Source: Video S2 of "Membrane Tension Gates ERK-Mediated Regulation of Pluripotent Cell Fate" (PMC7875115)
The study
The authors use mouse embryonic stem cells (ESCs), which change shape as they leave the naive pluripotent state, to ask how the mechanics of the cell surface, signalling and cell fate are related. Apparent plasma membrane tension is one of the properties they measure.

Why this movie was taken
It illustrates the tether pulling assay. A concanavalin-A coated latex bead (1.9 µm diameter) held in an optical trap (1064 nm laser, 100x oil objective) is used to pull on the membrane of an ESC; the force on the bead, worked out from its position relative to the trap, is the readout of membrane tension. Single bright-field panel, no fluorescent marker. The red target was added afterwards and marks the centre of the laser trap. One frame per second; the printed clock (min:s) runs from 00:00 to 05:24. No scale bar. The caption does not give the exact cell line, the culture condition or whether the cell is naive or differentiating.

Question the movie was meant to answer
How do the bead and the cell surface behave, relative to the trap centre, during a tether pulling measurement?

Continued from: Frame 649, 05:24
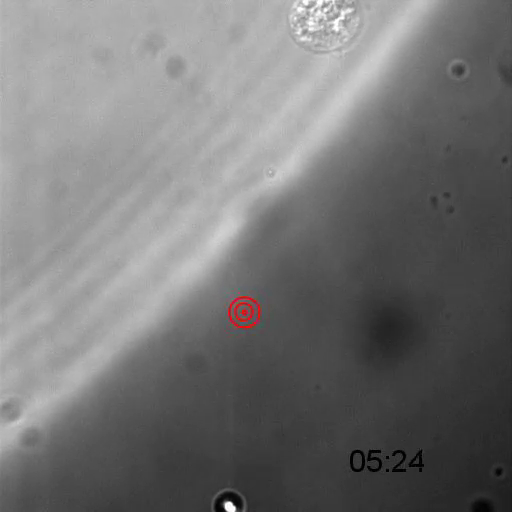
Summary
Apparent membrane tension reflects bilayer tension, membrane-cortex attachment and, in a tether, bending stiffness. Stage motion brought the stem-cell surface to the bead by about 00:11 and pressed it there until about 01:34, giving concanavalin A time to bind surface glycoproteins. On withdrawal the bead followed the cell, peaking nearly 0.5 µm from the trap centre at about 01:55, so adhesion had formed. The load then fell sharply within two seconds and eased to about 0.3 µm by 02:16, probably as membrane came away from the cortex. From about 02:30 the connection behaved as a fluid tether. Each withdrawal pulled the bead out by about 0.04-0.14 µm, and each longer hold let it ease back over tens of seconds. The space between bead and cell nevertheless grew to about 7 µm by 04:31 with little net change in load, so membrane probably flowed in from surface stores. The fastest pull, after 05:04, raised the load again by about 0.1 µm. Just after 05:10 the bead left the trap and moved toward the cell, slowing until 05:24, probably drawn by the retracting tether.

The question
The movie answers this well in relative terms. The bead sits on the trap centre before contact (00:00) and 0.1-0.15 µm beyond it, away from the cell, during compression (00:44 to 01:27). It is pulled nearly 0.5 µm toward the cell on retraction (01:55), drops back, then rises with each pull and relaxes in each hold, staying between about 0.3 and 0.5 µm (02:16 to 05:10). It finally leaves the trap (05:13, 05:24). The cell surface moves with the stage and shows no lasting deformation: the knobs and short rod beneath the bead look the same after retraction as before contact. The tether is never resolved. Without trap stiffness, force in piconewtons, tether number and naive or differentiating state remain unknown.

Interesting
1. Load rises during pulls and relaxes during holds, yet changes little as the tether lengthens severalfold (02:30 to 05:01). This suggests a ready membrane reservoir, perhaps microvilli or folds, reached through resistance to membrane flow. I am confident of the rise and decay but not of their cause. Pulls at several speeds with holds of minutes, with and without caveolae disruption or microvillus loss, could test this. Static tension should be read late in a hold.

2. The early pull peaks at 01:55 and falls sharply. In other cells this is attributed to membrane detaching locally from the cortex (PMC9887938), but slipping lectin bonds could look similar. Confidence is moderate. Calibrated force traces with labelled membrane and F-actin, with ezrin inhibited or held active, could separate these.

3. After release the bead moves far more slowly than water drag predicts for a typical tether force, and decelerates. Membrane proteins and cortical anchors may resist returning lipid. Confidence is low: coverslip friction, residual trapping or a weakened tether could contribute. Repeated laser-off releases well above the glass, at different tether lengths and with altered membrane-cortex attachment, could test it.

